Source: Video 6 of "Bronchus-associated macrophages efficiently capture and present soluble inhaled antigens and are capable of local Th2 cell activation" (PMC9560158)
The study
The authors use two-photon microscopy and flow cytometry in reporter mice to ask which antigen presenting cells near the bronchial airways take up inhaled antigen, and how these cells behave towards T cells.

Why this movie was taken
It is the second of two examples filmed to look at effector CD4 T cells and bronchus-associated macrophages (BAMs) in the lung after allergen challenge. OVA-specific OT-II CD4 T cells carrying a β-actin-CFP transgene (shown red) were transferred into CX3CR1-GFP x CD11c-YFP mice. Bright CX3CR1-GFP marks BAMs (green); bright CD11c-YFP marks dendritic cells (yellow). Mice were sensitized intranasally with OVA plus low-dose LPS, then challenged 9-10 days later with intranasal OVA alone; the lung was isolated 6 h after challenge. A live precision-cut slice was filmed at 35-37°C. Single panel, rendered from a 22 µm z-stack; methods give one stack every 30 s. Printed clock (hh:mm:ss) runs from 00:00:00 to 00:30:00. Scale bar 10 µm.

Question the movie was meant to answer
Does the T cell contact the BAM, and if so, for how long and in what way?

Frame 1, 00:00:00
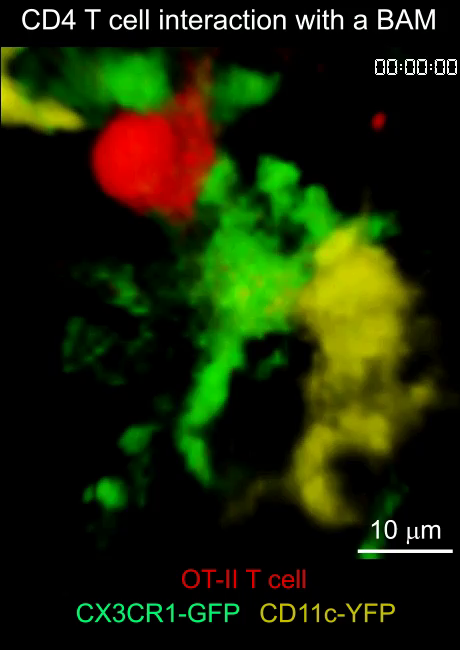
Around the airways, bronchus-associated macrophages (BAMs) sit as branched, largely stationary sentinels alongside dendritic cells, and both can present peptide on MHC II. A primed CD4 T cell crawling through this tissue normally samples such cells with brief touches. When its receptor finds its peptide, here OVA on I-Ab, it tends to slow, stay and receive signals for cytokine release. This slice was taken 6 h after OVA challenge, so presenting cells have probably had time to process antigen, and the movie asks whether the OT-II effector treats the BAM as a partner.

At the start, the T cell already lies against the BAM: its edge abuts the tip of one short BAM process, while most of the BAM body remains free. The T cell has a bright, rounded body about 9 µm across and a dimmer flank on the BAM side that also extends away from the BAM, perhaps a spread or protruding part of a polarized cell. It also borders other GFP-bright material, possibly a second BAM. The BAM extends several stubby processes and one long one, and a large dendritic cell adjoins its opposite side. Because this is a projection through depth, apparent touching is not yet proof of contact, and one frame cannot show duration.

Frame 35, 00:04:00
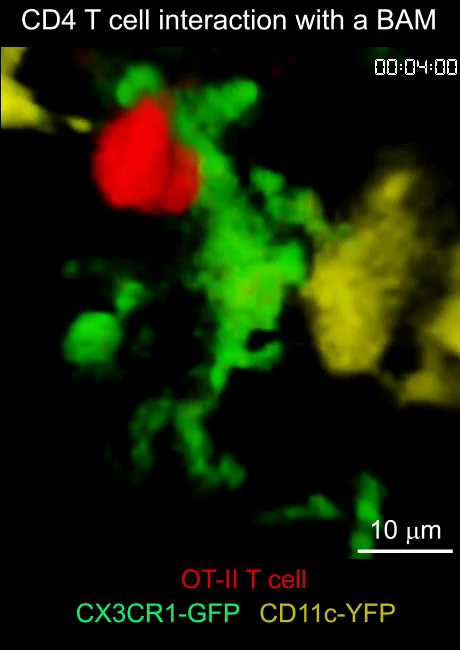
The T cell holds its place and the BAM builds a broader contact with it, which looks more like a retained partner than a passing touch. The T cell shifts by no more than a micrometre or two in four minutes, whereas effector T cells free to crawl in tissue often cover several micrometres per minute. Its dim extension pointing away from the BAM is lost within the first minute or so, leaving a compact body with a smaller lobe against the BAM. That fits a crawling cell that has stopped, probably through receptor and integrin adhesion, although physical confinement could also hold it.

The BAM's short process lengthens along the T cell's flank and now appears continuous with the GFP-bright material beyond, so that material may belong to this BAM rather than a second one. Meanwhile its long process thins and branches at the far end. The dendritic cell is livelier: it withdraws its far end by roughly 15 µm, mostly after the first minute, and narrows its border with the BAM.

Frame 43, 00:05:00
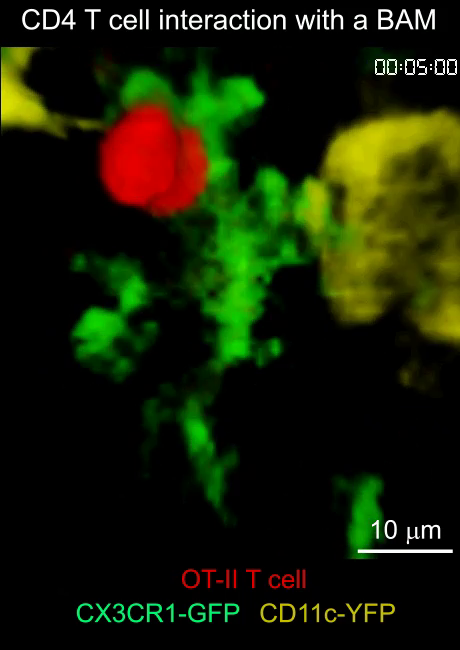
The T cell stays attached through another minute in which its neighbours remodel, so the contact seems to tolerate changes in BAM shape. Its compact body moves about a micrometre at most, and its smaller lobe spreads along the BAM-facing side. This could be the T cell flattening against its partner, although a slight rotation would look similar. BAM processes still border its flank and far end, while the BAM's body narrows and the neck of its long process fades.

The dendritic cell is the fastest mover. Within 30 seconds it pushes out a broad front, and its opposite end then draws back about 5 µm, as expected of actin-driven veils. Its border with the BAM body opens, leaving a short BAM process carrying mixed GFP and YFP signal to bridge the two cells; overlap in depth could explain the mixture. Because several structures fade or appear together, a small focal shift may exaggerate these changes.

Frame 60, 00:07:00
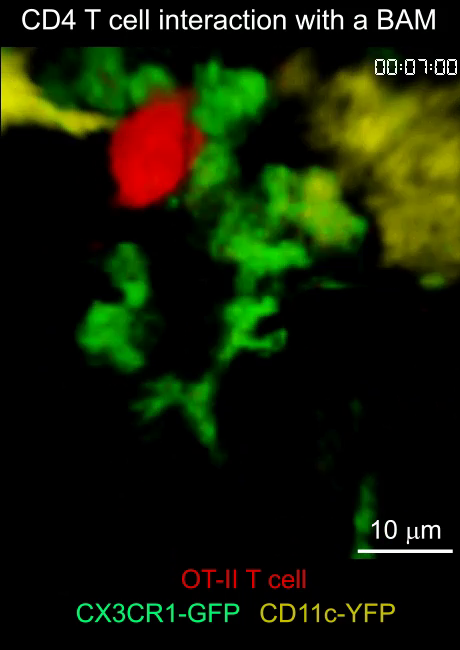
The T cell stays on the BAM for a seventh minute while changing its own shape, so it looks anchored yet still active. Its body shifts by about a micrometre, but the BAM-facing lobe shrinks step by step to a thin rim and the cell becomes oblong with a tapered end. This weakens the idea of progressive flattening; the lobe may have been drawn in or rotated out of view.

The BAM draws in its long process by several micrometres and thins its lower trunk, while its lobes beside the T cell stay full, probably by moving cytoplasm and actin toward that side. The large dendritic cell backs away about 5 µm and opens a gap. The lobe with mixed GFP and YFP stays with the BAM and enlarges, so overlap with that dendritic cell no longer explains it well; the BAM may itself express CD11c.

A second dendritic cell thickens its thin process up to the T cell's free side, so the T cell may now touch two presenting cells.

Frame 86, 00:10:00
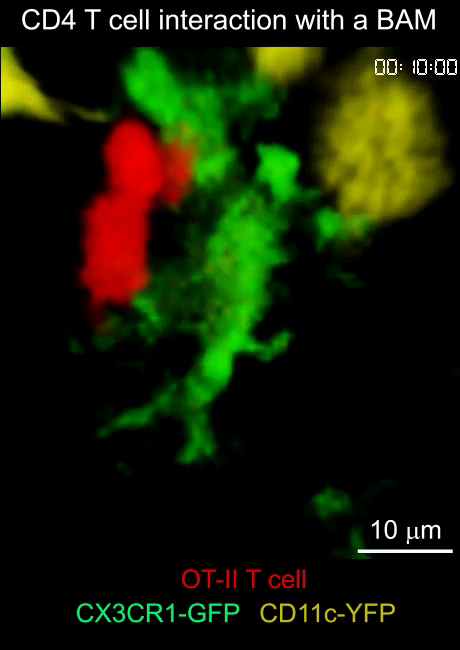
The T cell stops holding a compact shape and stretches along the BAM while keeping its original contact, so it looks tethered rather than arrested. Its tapered end pushes out about 10 µm, most of it by 9 minutes, and fills into a second, larger lobe, while its other end follows only about 3 µm. This suggests an actin-driven front pulling cytoplasm through a narrow waist while adhesion slows the rear. A second T cell emerging from below remains possible. Such extension weakens physical confinement as the cause of the earlier stall. The dim lobe regrows against the BAM, probably a persistent adhesion site.

The BAM rebuilds around this new shape: its trunk refills, and GFP-bright processes meet the advancing front, later joined to its body by a faint veil. Contact now spans two regions. The second dendritic cell thins its process to a thread. The large one stands 2-3 µm clear of the BAM around 8 minutes, then rounds up and comes back to border a BAM side process from 9 minutes. The mixed-signal lobe loses most of its YFP, weakening my suggestion that the BAM expresses CD11c.

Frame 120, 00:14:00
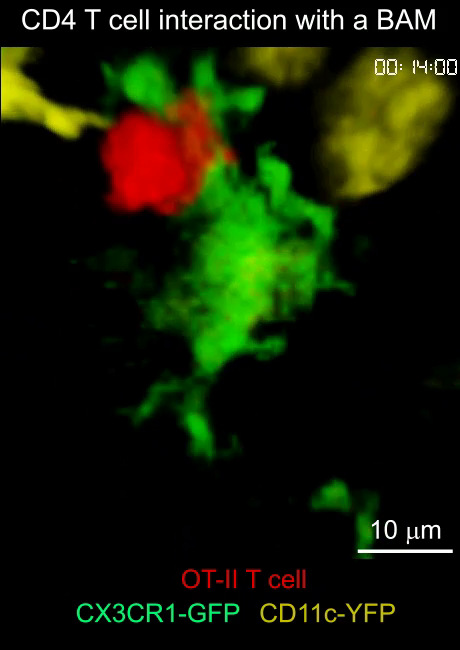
The T cell abandons its excursion and recoils to its original contact, the strongest sign so far that it is tethered there. Its front first reaches about 5 µm farther, then withdraws some 15 µm in 90 seconds, leaving a compact body by 12 minutes. Probably the front failed to find firm adhesion and myosin contraction pulled the cytoplasm back to the anchored site. Because both lobes merge into one body, the second-T-cell alternative weakens, and the larger lobe was a reversible probe rather than the start of departure.

The dim BAM-facing lobe persists throughout, then spreads along the BAM and sends a short spur over it by 14 minutes. Sustained receptor and integrin signalling could maintain this, but the movie reports neither.

The BAM loses most of the veil and processes that met the front, while its trunk broadens and fills toward the retained contact. The second dendritic cell thickens its process back to the T cell's free side, so contact with two presenting cells is again possible. The large dendritic cell keeps a narrow border of a few micrometres with a BAM side process until about 12.5 minutes, then elongates and stands roughly a micrometre or more away.

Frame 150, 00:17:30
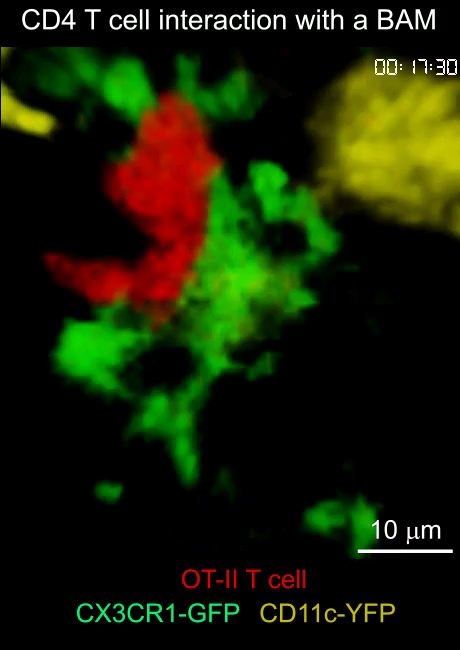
The T cell converts its tethered contact into a broad one, crawling over the BAM without letting go. A small protrusion on its free side is gone within 30 seconds. A front along the BAM flank persists instead, advancing fastest between 15 and 16.5 minutes and then hooking some 10 µm away from the BAM body. The original contact remains, so the apposed border grows from roughly 7 to 15 µm or more. As the front fills, the bright rounded body shrinks and the cell becomes evenly bright, which fits one cell pouring cytoplasm forward from a held site. Actin growth guided by BAM adhesion could explain this, though signalling is not reported.

The BAM thins its trunk while a GFP-bright lobe appears within a minute beneath the hook, bridged to it by fine strands; this is probably a refilled process, although another cell rising from depth is possible. The second dendritic cell withdraws from the T cell, so that contact was transient. The large one enlarges and briefly extends a veil toward the BAM.

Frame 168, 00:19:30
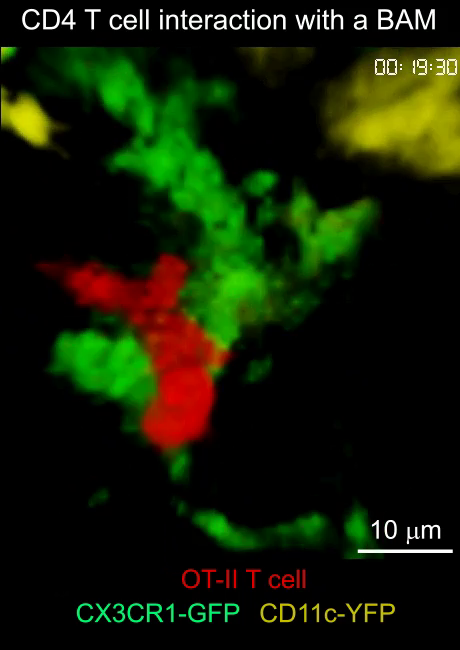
The T cell lets go of its original anchor and crawls along the BAM, so the attachment site moves while the partner stays the same. Its front first pushes about 5 µm down between the BAM body and the GFP-bright lobe, stretching the cell. Its rear then snaps forward some 10 µm between 18.5 and 19 minutes while the front gains another 5 µm, and bright cytoplasm rounds up at the leading end by 19.5 minutes. Probably new integrin adhesions held the front while myosin contraction and loss of old adhesions freed the rear. The side hook remains extended, perhaps as a second foothold. The earlier idea of a persistent anchor needs correcting: that site was releasable.

A broad BAM process shows along the vacated flank within 30 seconds. Faint GFP already showed through the T cell there, as it does where the cell covers known BAM, so this process was probably uncovered rather than newly extended. That would mean the T cell had overlain a face of the BAM, not only its edge. The lower trunk in turn is hidden or displaced beneath the advancing cell. The GFP-bright lobe joins that trunk by 18 minutes, favouring a refilled BAM process over another cell. A separate GFP-bright thread, rooted in a strand beyond the BAM, reaches toward the trunk's tip. The large dendritic cell draws about 5 µm away, leaving the BAM as the T cell's only evident partner.

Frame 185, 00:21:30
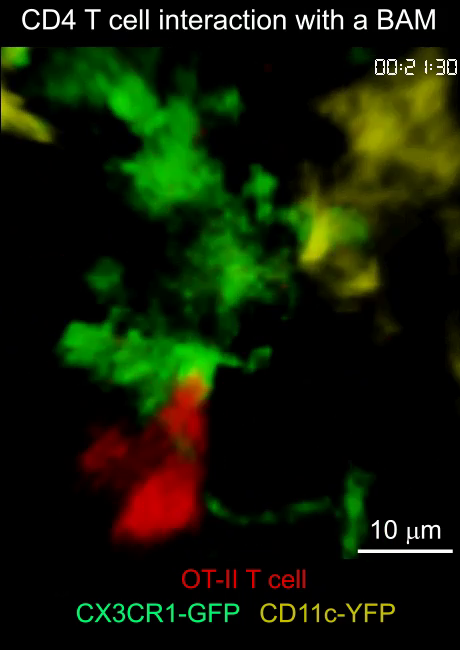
The T cell moves most of its cell body off the BAM but stays joined to it by a narrowing tail, a sign of detachment under way rather than complete. It withdraws the side hook within 30 seconds, so my second-foothold idea fails, and draws in its rear by 20.5 minutes. A dim, thin veil meanwhile spreads about 10 µm from the free end, while the bright body stays against the BAM until 21 minutes. The body then passes about 11 µm through that veil in 30 seconds. Probably an actin-driven front anchored first, then myosin squeezed nucleus and cytoplasm forward; the emptying rear argues against a second T cell.

GFP-bright BAM joins lobe to trunk where the T cell had lain. Little GFP showed through the cell there beforehand, so the BAM may have filled the space, although uncovering of a deeper process is also possible. The BAM keeps its tip on the T cell's tail, where mixed signal is probably overlap. The GFP-bright thread from beyond the BAM reaches the T cell's side and thins there; whether it belongs to this BAM or to another GFP-bright cell is unclear. The large dendritic cell sends a YFP veil to the mixed-signal lobe, favouring dendritic cell overlap as that lobe's YFP source.

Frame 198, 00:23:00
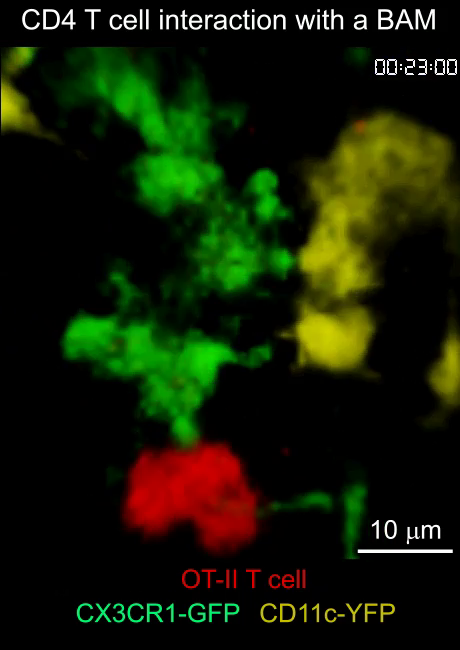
The T cell stalls its departure and stays joined to the BAM by a narrow contact. Within 30 seconds it gathers its bright cytoplasm into a broad, two-lobed body about 14 µm across, spreading some 6 µm along the thin GFP-bright thread, and then barely moves. It may be probing two directions without a dominant actin front.

Its tail dims, reappears at 22.5 minutes and is gone by 23, probably drawn in by myosin contraction. A BAM process remains where the tail was, its rounded tip still abutting the T cell. GFP already marked that spot, so the withdrawing tail probably uncovered a process lying alongside it, though slight BAM extension is possible. The border is now only 2-3 µm wide, and true membrane contact is unproven in projection.

The large dendritic cell pushes about 8 µm past the BAM, its leading lobe filling in the last minute. The mixed-signal lobe resolves into YFP there and GFP on the BAM side, further favouring overlap of two cells.

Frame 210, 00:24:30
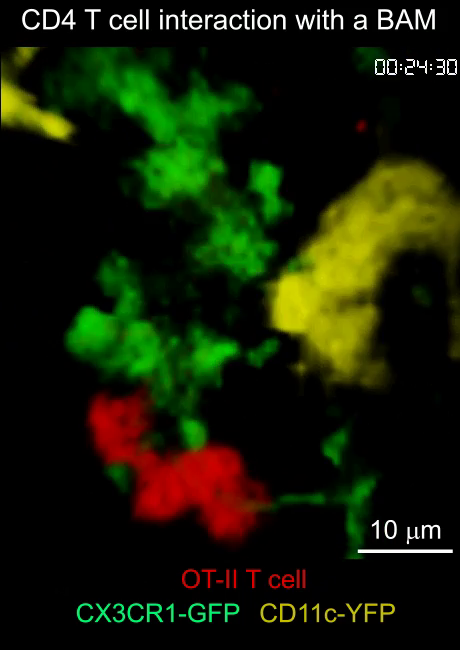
The T cell turns back toward the BAM, so the departure I called detachment under way now looks like another reversible excursion. The corner of its body facing the BAM's side lobe sharpens by 23.5 minutes and becomes a narrow, bent arm by 24. Over the next 30 seconds the arm fills into a lobe about 6 µm wide, ending against the BAM's underside roughly 7 µm from the old border. Its gradual growth from the body favours one cell over a second T cell arriving.

The main body barely moves and keeps abutting the BAM tip, so the T cell now straddles that process with two apparent contacts. Probably a new actin-driven front is probing the BAM while the old contact holds; adhesion or local chemokine could guide it, but neither is reported.

The BAM thins and dims between its body and that tip, while a side process thickens. The large dendritic cell draws its far edge in by about 5 µm and fills forward past the BAM. Its border with the BAM body opens to roughly 1-2 µm at 24 minutes and is only narrowing again by 24.5, with a small GFP-bright patch left on its edge.

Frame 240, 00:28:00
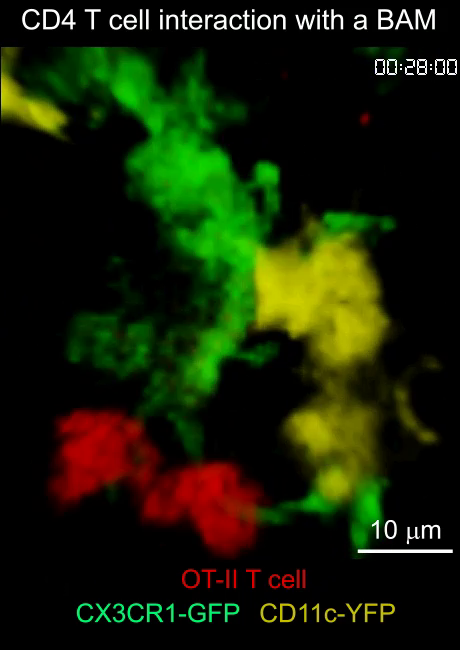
The T cell gives up its new foothold and redistributes its cytoplasm sideways, so its link to the BAM weakens to faint tips. The arm stays against the BAM's underside until 25 minutes, then swings outward, leaving a gap beneath the BAM's side lobe. It flattens into a pointed front by 26.5 minutes and fills to about 10 µm across by 28, joined to the other lobe by a narrow waist. This probably reflects two competing actin fronts in one cell, since similar lobes merged before; division or a second T cell is less likely. My reading of a turn back toward the BAM was premature.

The BAM thins its process between the lobes to a dim wisp and dims its side lobe, while its trunk refills beside the large dendritic cell. That cell withdraws its arching far end by 26 minutes and builds a roughly 8 µm border with the BAM. A YFP-bright lobe then grows near the T cell's GFP-bright thread, faintly bridged to the dendritic cell, so probably its extension.

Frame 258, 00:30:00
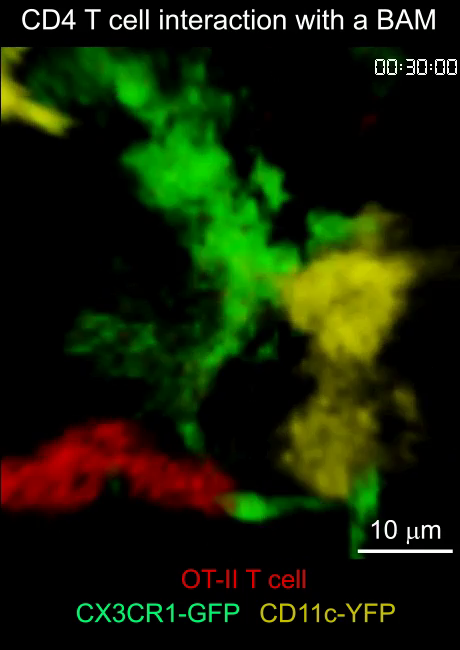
The T cell settles its two-front contest: the front pointing away from the BAM wins and the cell polarizes outward, leaving only a narrow apparent link to the BAM. A dim projection leads by 28.5 minutes, then fills and reaches the edge of the field by 29.5, an advance of at least 5 µm; by 30 the front runs out of view, so the cell's true length is unknown. The opposite lobe stays broad until 29.5 minutes, then tapers within 30 seconds as the waist disappears. This fits actin pulling from the front and late myosin contraction behind, and it further favours one cell over two.

The BAM keeps a thin process tip at or within about a micrometre of the T cell's flank. The shrinking lobe uncovers the swollen end of the GFP-bright thread, which the T cell's rear still overlaps, so the thread may be another GFP-bright partner or simply lie at another depth. The large dendritic cell narrows its border with the BAM, which then bridges to it with a short process.

Over 30 minutes, the T cell has held a prolonged but shifting contact with the BAM, now apparently weakening; complete release is not shown, nor is antigen signalling.

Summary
Bronchus-associated macrophages (BAMs) hold their place near airways, remodel their processes, and can present antigen to primed CD4 T cells. Here, one OT-II T cell stays beside one BAM while changing how it holds on. From 0 to 7 minutes it is a compact cell at the BAM's upper process, with less than a micrometre of net displacement. It stretches about 10 µm along the BAM by 10 minutes, then recoils to its original site by 12. From 14 to 17.5 minutes it crawls down the BAM's flank, roughly doubling the apparent border to about 15 µm. It releases its first site near 19 minutes and passes most of its body beyond the BAM by 21.5, linked by a tail and then a process tip. It sends an arm back at 24 minutes, abandons it, and polarizes outward by 30. Adhesion, actin fronts and myosin contraction probably drive these steps. BAM that appears where the T cell has left was probably uncovered at 19 minutes, and may partly be new extension later. A large dendritic cell repeatedly leaves and rejoins the BAM.

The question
Yes, apparently: the T cell borders the BAM from the first frame and for at least 28 minutes, first at a steady site, then as a broad moving contact, then through narrow tips. The movie answers this partly. Frames at 0, 7 and 17:30 show the sustained border best, 23:00 shows it reduced to 2-3 µm, and at 30:00 only a doubtful link to a process tip remains. The start precedes filming and complete release is not shown, so total duration is unknown. In the companion example (Video 5), another T cell shifts around its BAM and still borders it at 30 minutes, so long, mobile contact is not peculiar to this cell. Projection through 22 µm cannot prove membrane contact. Two chosen examples, without antigen or signalling controls, cannot show that recognition of OVA holds these cells.

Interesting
The T cell switches from near arrest to travel on one BAM. Its centre moves about 31 µm between 17.5 and 22 minutes, nearly 7 µm per minute, most of it along the BAM. In lymph nodes, average speeds below 4 µm per minute have been taken as synapse-like, and motile contacts, called kinapses, can still deliver signals [PMC6743022]. This T cell may use both modes in turn. I am fairly sure of the movement, unsure of signalling. Calcium or NFAT reporters, with MHC II blockade or non-specific T cells, would test it.

The T cell extends fronts and then abandons them, at 10-12 and 24-26 minutes. It may be probing for adhesion or chemokine before committing. I am fairly confident these belong to one cell; the cause is a guess. Membrane and F-actin labels, with LFA-1 or chemokine receptor blockade, could separate explanations.

The large dendritic cell borders the BAM at the start, parts from it around 8 minutes, touches a side process from 9 to 12.5, reaches it briefly by a veil near 16, returns at 20.5 and, after a short gap near 24, stays from 25 minutes. In fixed naive lung, about 40% of one airway macrophage subset touches CD103-positive dendritic cells [PMC5964136], so such contacts are common there. They could allow antigen or signal exchange, or simply reflect crowding. I am moderately sure of the apposition, not of function. Fluorescent OVA and thinner optical sections could reveal transfer; comparison with random encounters would test preference.

